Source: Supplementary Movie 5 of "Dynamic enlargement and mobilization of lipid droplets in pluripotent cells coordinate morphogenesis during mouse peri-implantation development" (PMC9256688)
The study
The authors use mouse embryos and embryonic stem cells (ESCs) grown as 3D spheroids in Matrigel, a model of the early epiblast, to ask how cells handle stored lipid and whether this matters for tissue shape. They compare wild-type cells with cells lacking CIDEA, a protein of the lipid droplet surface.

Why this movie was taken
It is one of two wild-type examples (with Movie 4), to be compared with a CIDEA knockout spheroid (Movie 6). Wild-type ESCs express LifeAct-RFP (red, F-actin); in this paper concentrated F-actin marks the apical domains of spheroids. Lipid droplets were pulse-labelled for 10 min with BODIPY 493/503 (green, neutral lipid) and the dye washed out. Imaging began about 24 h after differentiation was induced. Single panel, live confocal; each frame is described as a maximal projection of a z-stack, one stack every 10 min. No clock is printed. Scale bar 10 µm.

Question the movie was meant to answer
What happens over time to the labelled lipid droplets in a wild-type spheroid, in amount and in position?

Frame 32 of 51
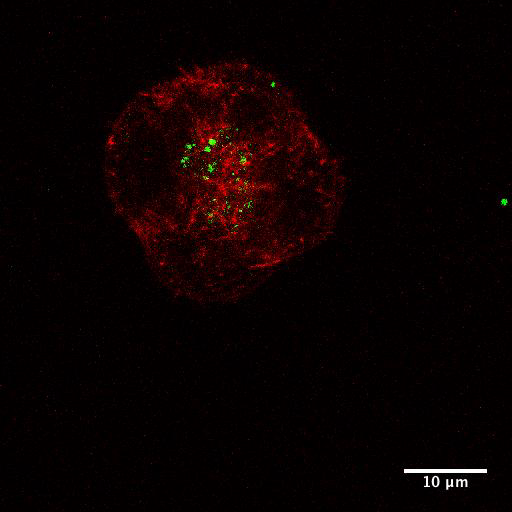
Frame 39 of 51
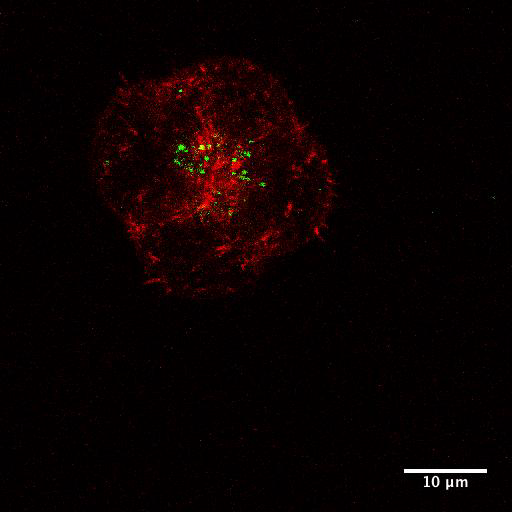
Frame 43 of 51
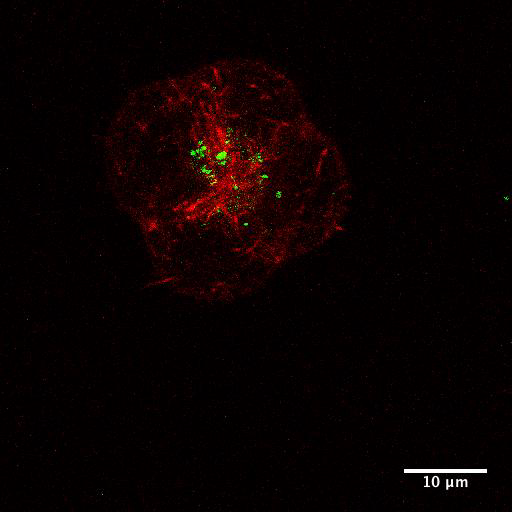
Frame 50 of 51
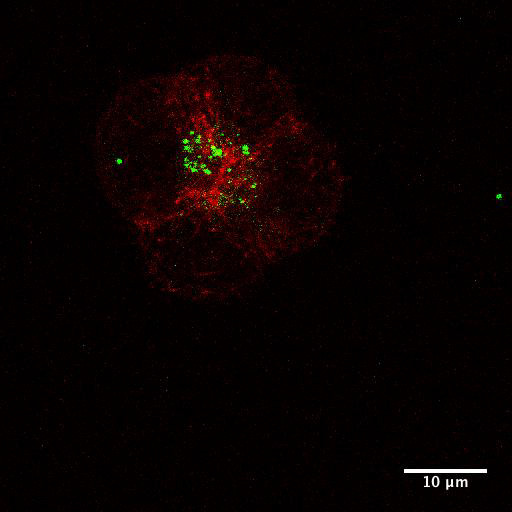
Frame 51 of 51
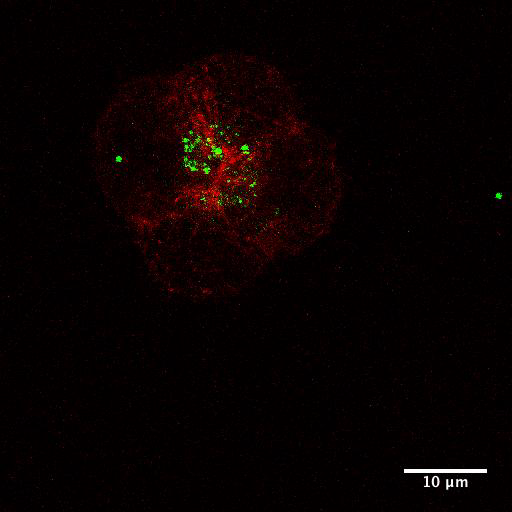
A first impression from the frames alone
Droplets become larger in one pool while neighbouring pools stay fine-grained. Seen: at frame 1 the pools mix bright spots with dense fine puncta. By frames 43-51 the left-hand pool consists of several discrete bright droplets of similar size, while the right and lower pools are mostly weak fine puncta, apart from one or two bright droplets across the central streak. Established: CIDEA promotes lipid transfer between touching droplets, producing fewer, larger ones. Inference: cells sharing one apical centre may differ in CIDEA level, differentiation state or droplet contact, so coarsening may be decided cell by cell. Several left-hand droplets brighten together rather than one growing at its neighbours' expense, so better placement of this cell in the imaged depth is a serious alternative.

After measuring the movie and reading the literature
One side's fat droplets look brighter throughout
In one small ball of mouse stem cells, the fat droplets on the left were brighter than those beside them in every one of 51 images, including the first, so the film shows a lasting difference between regions and not one group steadily growing.

The deciding test, droplet volume per cell in 3D, cannot be run: the movie is a projection of one spheroid, and the pools here are boxes, not segmented cells. What follows concerns brightness in regions.

The first reader saw droplets become larger in the left-hand pool of a wild-type spheroid while right and lower pools stayed fine. A difference is there: the five brightest left spots exceed those of the right and lower boxes in 51 of 51 frames. 'Become' is not supported. The contrast exists at frames 1-6 (left/right 1.46 for the brightest spots, 1.71 for medians) and shows no trend over 34 frames. The left pool dims after frame 6 and recovers; top intensity (6152 to 5933), fitted width (3.61 to 3.83 px) and spot count (11.2 to 10.6) end near where they began. Fusion should give fewer, larger droplets with shrinking donors. The measure registers growth in Movie 1, the paper's fusion movie, though that movie also brightens.

Some results favour the first reader. The contrast widens (median ratio to 2.41), mostly because the right and lower pools lost brighter spots and fitted narrower. The left median rises late while the right does not, although the brightest spots of both rise by about a fifth. One object on the central streak gains signal around frame 43 and looks lobed, so fusion or overlap is possible; the right pool's brightest spot also rises late.

Two imaging changes cloud the last frames. Droplets become still in all pools, for unknown reasons, though right and lower pools were as still in frames 1-6. Depth seems to shift at frames 44-45: a peripheral droplet appears, debris beside the spheroid brightens and surface actin spikes give way to internal streaks. Against a simple depth account, the debris tracks only the lower pool. A fixed tilt remains the main rival.

The pattern repeats in 0 of 2 other spheroid movies: in wild-type Movie 4 the dim sector changes over time, and the knockout has mostly weak spots. CIDEA level, differentiation state and cell ownership are untested, so 'decided cell by cell' is not supported.

The paper measures droplets per spheroid and uses this movie for apical movement; its only figure of this experiment, Fig. 4a, makes no comparison of neighbours. Droplet differences among clonal cells are known, for example in 3T3-L1 cells. What is left is one unreplicated example. The original stacks would settle it.

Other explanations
1. Fixed depth or tilt bias, left region better placed in the stack throughout, about 0.27. For: depth markers fluctuate strongly although frames are called maximal projections. Against: contrast survives large swings of the marker. It cannot be tested without the stacks.
2. True local coarsening by CIDEA-type fusion, about 0.12. For: the central object gains signal at f43 and is lobed; neighbours become finer; the paper shows slow CIDEA-dependent fusion in ESCs. Against: 1 object, on the streak; left spots do not become fewer; left ends as it began. A donor-shrinks, acceptor-grows test on tracked droplets was not possible at this frame interval and motion. The same measure detects growth in Movie 1 (median spot 2184 to 3870, mean object area 28 to 46 px), though that movie also brightens overall.
3. Noise or display, about 0.06. Fitted widths of 2-4 px are near the resolution limit (inference, about 0.12 um/px from the scale bar), so 'fine' may mean dim. Noise alone does not give 51/51.
4. Differences in CIDEA level or differentiation state: a possible cause of the main explanation; nothing in the movie measures either.

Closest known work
PMC2663816 (opened) is nearest: clonal 3T3-L1 cells differ in lipid droplet accumulation. Same: genetically identical cells differing in droplets. Different: other cell type, large samples, cell-resolved. 
PMC9256688 (source, opened): CIDEA-dependent fusion and pooled droplet sizes; no per-cell comparison. 
PMC4755750 (opened): CIDEA-driven slow donor-to-acceptor transfer; what true coarsening should look like. 
PMC9989828 (opened): Cidec transfer kinetics, variable between events. 
PMC4937419 (abstract only): droplet size subpopulations. 
Left as new: only a single unreplicated example, in one spheroid, of neighbouring regions round one apical centre differing in droplet brightness for a whole movie.

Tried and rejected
Noise as the whole cause: rejected, 51/51 frames. Bleaching as cause of the late rise: rejected, green does not fall late (frame mean 2.59 to 1.75 by frame 8, then up to 1.97 at frame 51) while red falls from about 12 to 9. Depth as frame-by-frame driver of the left pool: not supported by the debris marker, which tracks only the lower pool. Stillness as sole cause of the coarse look: not supported, since right and lower pools were similarly still in frames 1-6. Area above a fixed threshold as a size measure: set aside because it follows brightness. Exact repeated frames: none seen.

